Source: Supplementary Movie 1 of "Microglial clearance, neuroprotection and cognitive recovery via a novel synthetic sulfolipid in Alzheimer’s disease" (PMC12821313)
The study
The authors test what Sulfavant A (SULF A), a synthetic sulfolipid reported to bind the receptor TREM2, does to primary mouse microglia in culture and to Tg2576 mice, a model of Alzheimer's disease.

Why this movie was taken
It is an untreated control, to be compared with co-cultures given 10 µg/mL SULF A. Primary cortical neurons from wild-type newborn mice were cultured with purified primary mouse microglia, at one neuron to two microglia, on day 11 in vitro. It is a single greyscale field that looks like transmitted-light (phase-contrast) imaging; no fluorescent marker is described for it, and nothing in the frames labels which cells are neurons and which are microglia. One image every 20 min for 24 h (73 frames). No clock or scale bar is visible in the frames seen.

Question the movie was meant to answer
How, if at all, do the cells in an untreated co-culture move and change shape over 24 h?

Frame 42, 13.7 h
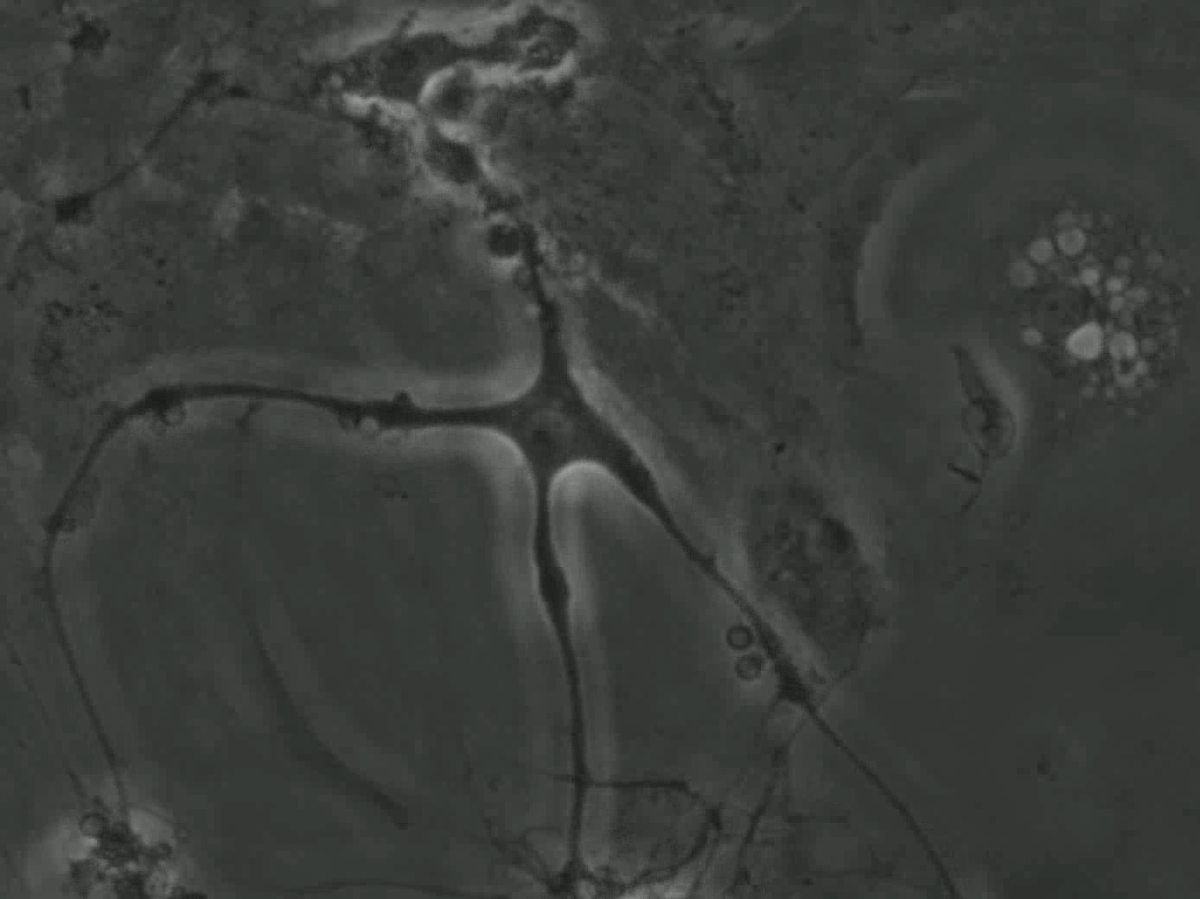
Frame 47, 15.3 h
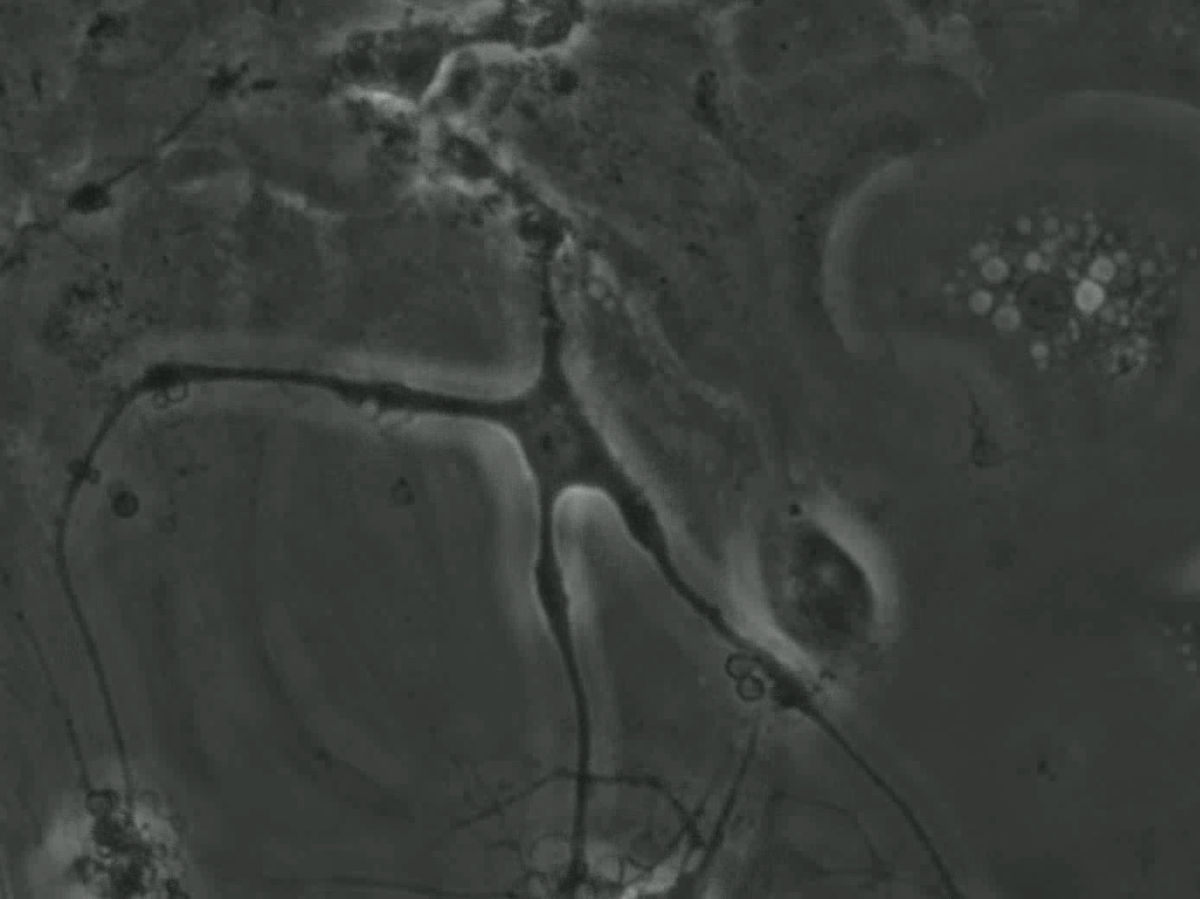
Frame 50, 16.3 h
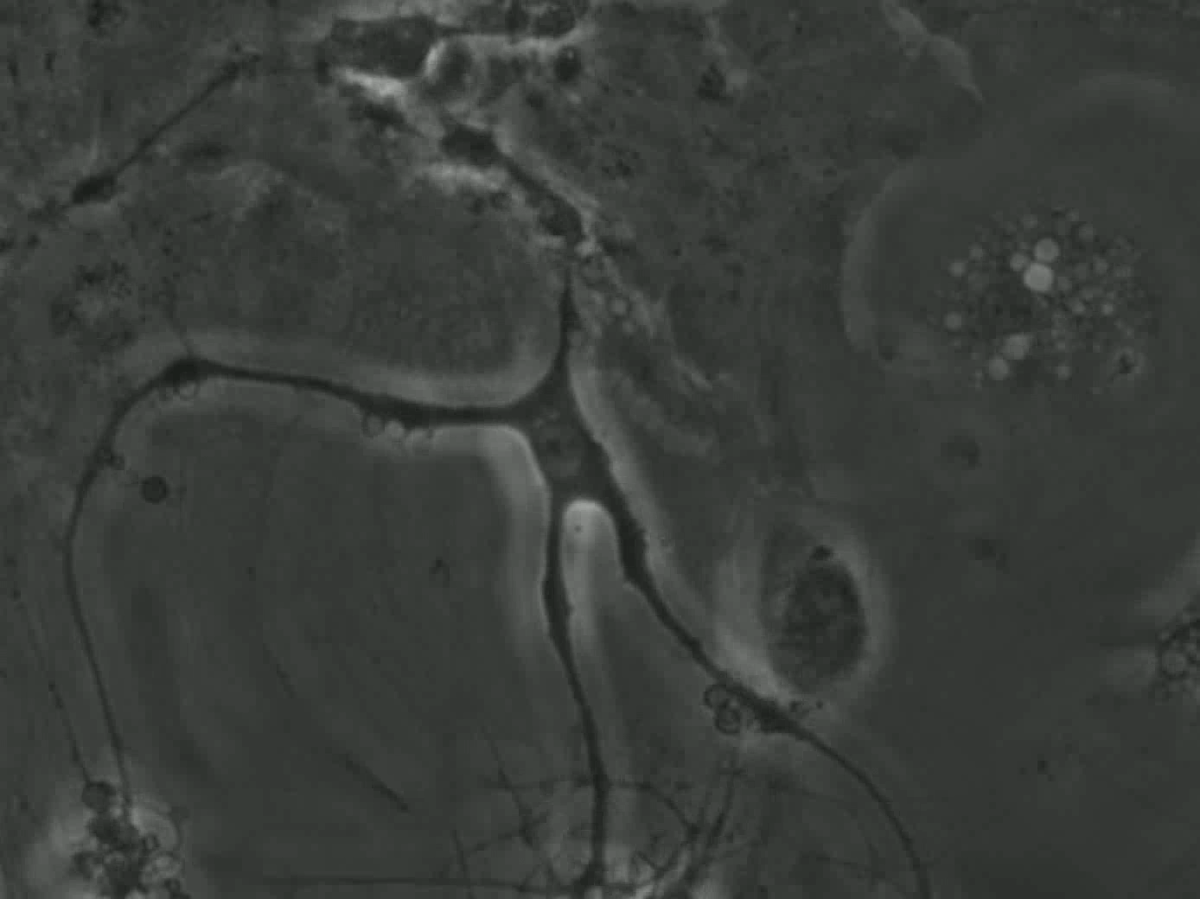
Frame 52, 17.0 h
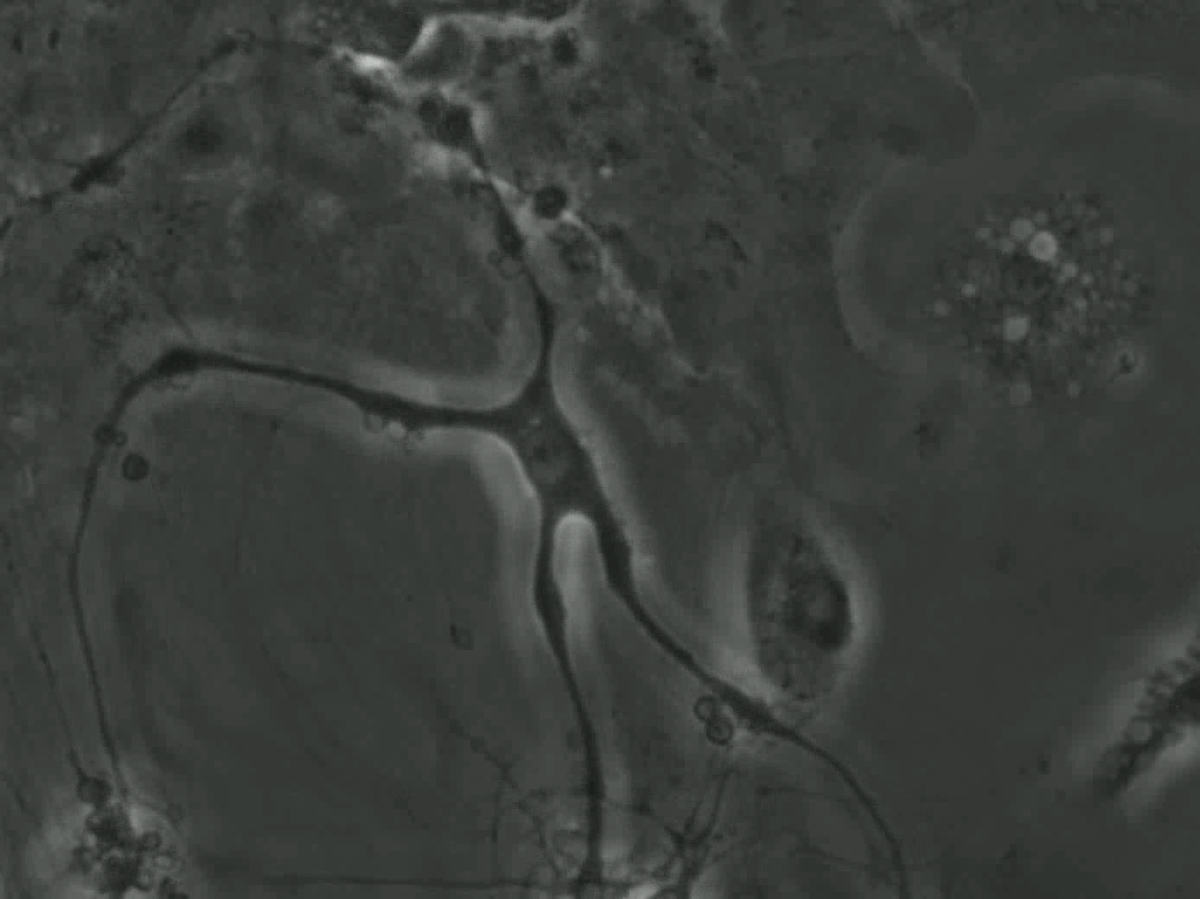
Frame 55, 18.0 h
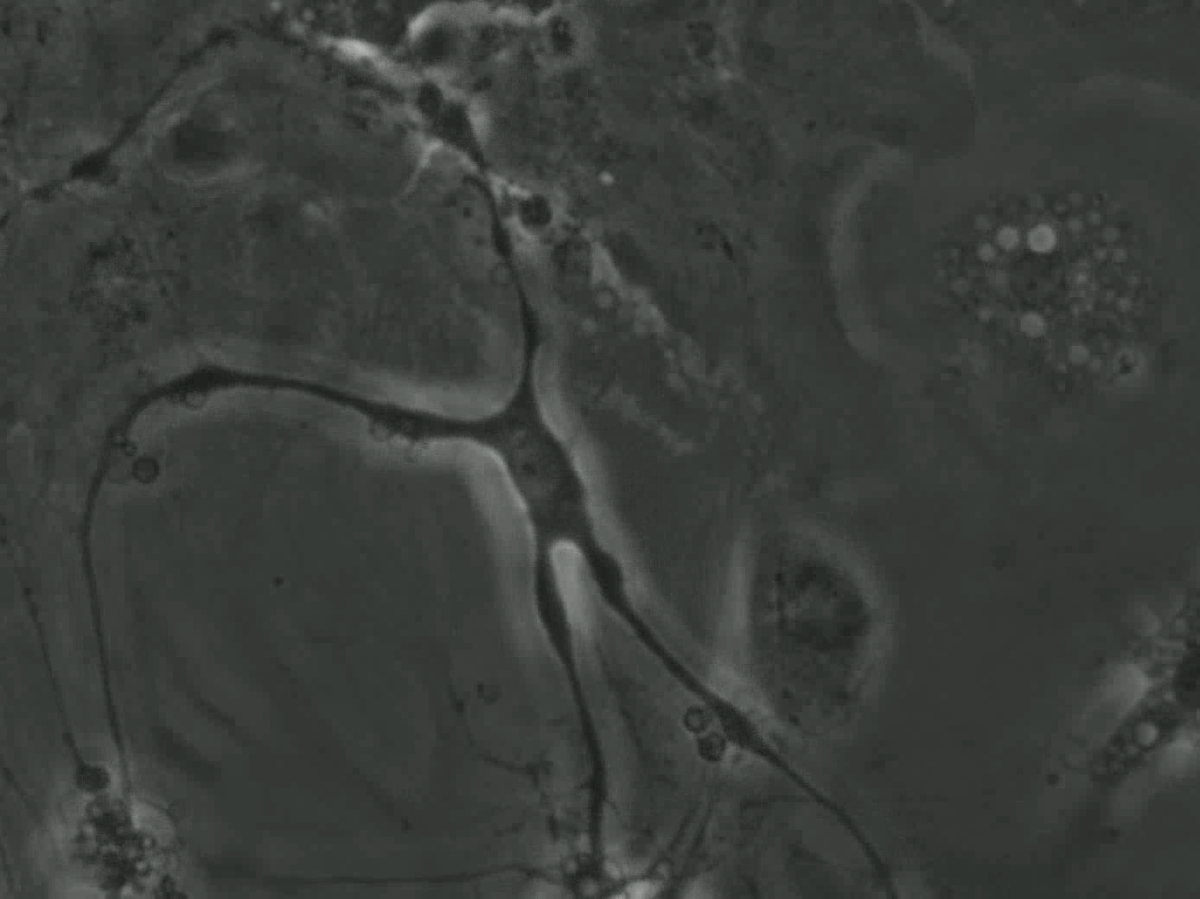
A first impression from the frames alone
The fork between two neuronal processes travels outward for hours and the soma becomes a long wedge. Seen: the fork moves from about half a nuclear width to about three and a half nuclear widths from the nucleolus. It starts before the soma slides, is fastest near 18.7-20.0 h, and then nearly stops. It advances along the lower process to about where a spindle-shaped swelling sat for hours, and that swelling is no longer separate afterwards. Known: axon shafts in explants can zipper together when adhesion outweighs tension. Inference: the two process bases may be zippering, or cytoplasm may be flowing into the angle and absorbing the swelling. Either would be a large remodelling of a neuron assumed to be established. The mechanism is open.

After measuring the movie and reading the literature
Two arms of a neuron merge from base
In two of four filmed cells that look like neurons, two arms of the same cell swing together over hours and become one thicker trunk from the cell body outward, so the fork between them ends up much further out.

The mechanism cannot be settled here: the film has no membrane or microtubule label, and no process was cut. What follows separates the movement seen from its inferred cause.

The cell looks like a multipolar neuron, although no label proves it. Two arms, one running down and one to the lower right, begin as clearly separate processes. In the second half of the movie they swing together, and the fork between them moves away from the nucleus.

The movement is real. Fork-to-nucleolus distance is about 50 px until frame 51, then 86 px at frame 58, 153 at 60 and 176 at 64, and it stays at 161-171 px to frame 70. That is 0.9 to 2.9 nuclear widths, less than first reported, and about 23 µm on a scale inferred from Fig. 2C. The largest step, 44 px in 20 minutes, far exceeds the roughly 3 px frame shift. The early fork motion, frames 42-50, barely lengthens the stem, and the real lengthening coincides with the nucleus sliding.

Evidence points two ways. For zipper-like closing: the angle falls from 61° to 19°, and the lower swelling stays about 150 px from the nucleolus, so the fork came to it. For cytoplasm or a web filling the angle: the fork edge is a rounded U until late, the stem is paler than the processes and seamless, and the lump on the other arm moved outward from 103 to 164 px. The stem width, 32-34 px, fits both. I favour zipper-like closing with some filling, at about 55%.

The event is clear in 2 of 4 fields. In MOESM5, a treated culture, two thin shafts close into one trunk over some twelve hours, with a sharp V, though the trunk is wider than the shafts together. MOESM4 shows thin processes converging on a stalk, not tracked. MOESM6 shows a fork that holds still. Nothing can be said about treatment.

The passages read in the source paper do not report it; Fig. 2C outlines microglia only and omits this field. The nearest paper opened describes zippering of axon shafts, where vertices move faster and usually stop abruptly. Cultured hippocampal neurons are known to remodel primary dendrites by growth and retraction. Merging of sister processes at the soma was not found in ten abstract-level searches, which is weak evidence.

Verdict: a real, modestly interesting remodelling, seen in two cells, best filed as a new setting for a known kind of process.

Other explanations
1. Soma cytoplasm or a contractile membrane web advances into the closing angle (about 40%). For: U-shaped edge; paler seamless stem; outward-moving lump on one process; wide trunk in MOESM5. Against: it does not by itself explain the angle closing, nor the lower swelling staying at a fixed distance. It may act together with zippering.
2. Nucleus and soma simply sliding down the lower process (about 3% as sole cause). For: the nucleolus moves about 67 px in frames 51-60. Against: the nucleolus-to-swelling distance is near-constant through frame 59.
3. Overlying cell, halo or focus effect (about 2%). For: strong halo in the narrow gap and a flat cell to the right. Against: both dark edges are followed into the stem and the new fork is stable for over 3 h.
What makes the arms swing together (tension, distal anchors, the flat cell) is untested.

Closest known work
Nearest, PMC5478281 (opened, passages): axon shaft zippering in mouse olfactory explants. Same: a mobile vertex advances as two shafts join, usually stopping rather abruptly; speeds 0.3-2 µm/min, against about 0.4 µm/min for our single fastest step. Differs: thin axons or fascicles in a network, minutes not hours, no soma in the vertex; most of our advance is well below their range, and our 19° at frame 59 lies where their angles are under-represented (below 20°).
PMC4338060 (opened, passages): time-lapse of dendrites in dissociated mouse hippocampal neurons. Same: primary dendrites are remodelled into the second week, and granule-cell primary dendrites fall from 4-5 to 3-4 by DIV 16. Differs: passages read describe growth, retraction and replacement, not merging.
PMC4699001 (opening only): same axon system. PMC3105010 (opening only): Purkinje dendrite remodelling, not seen to be this event.
Left as new: the setting only, two processes of one cell closing from the soma, in 2 of 4 fields.

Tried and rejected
Threshold segmentation of the whole cell failed, since the soma is nearly background grey. Automatic nucleolus tracking drifted to the cell edge and was replaced by eye readings. Fork tracking in frames 35-42 leaked into another gap and earlier frames were not checked, so nothing before 43 is used. Automatic fork apex in MOESM5 failed in several frames. Patch registration over long gaps failed. The idea that the soma absorbed a travelling swelling is not supported for the lower process (constant distance), but the other lump did move outward. A seam was looked for across the stem and not found; I had no known seam in these films to show that the test could see one, so this does not exclude zippering.

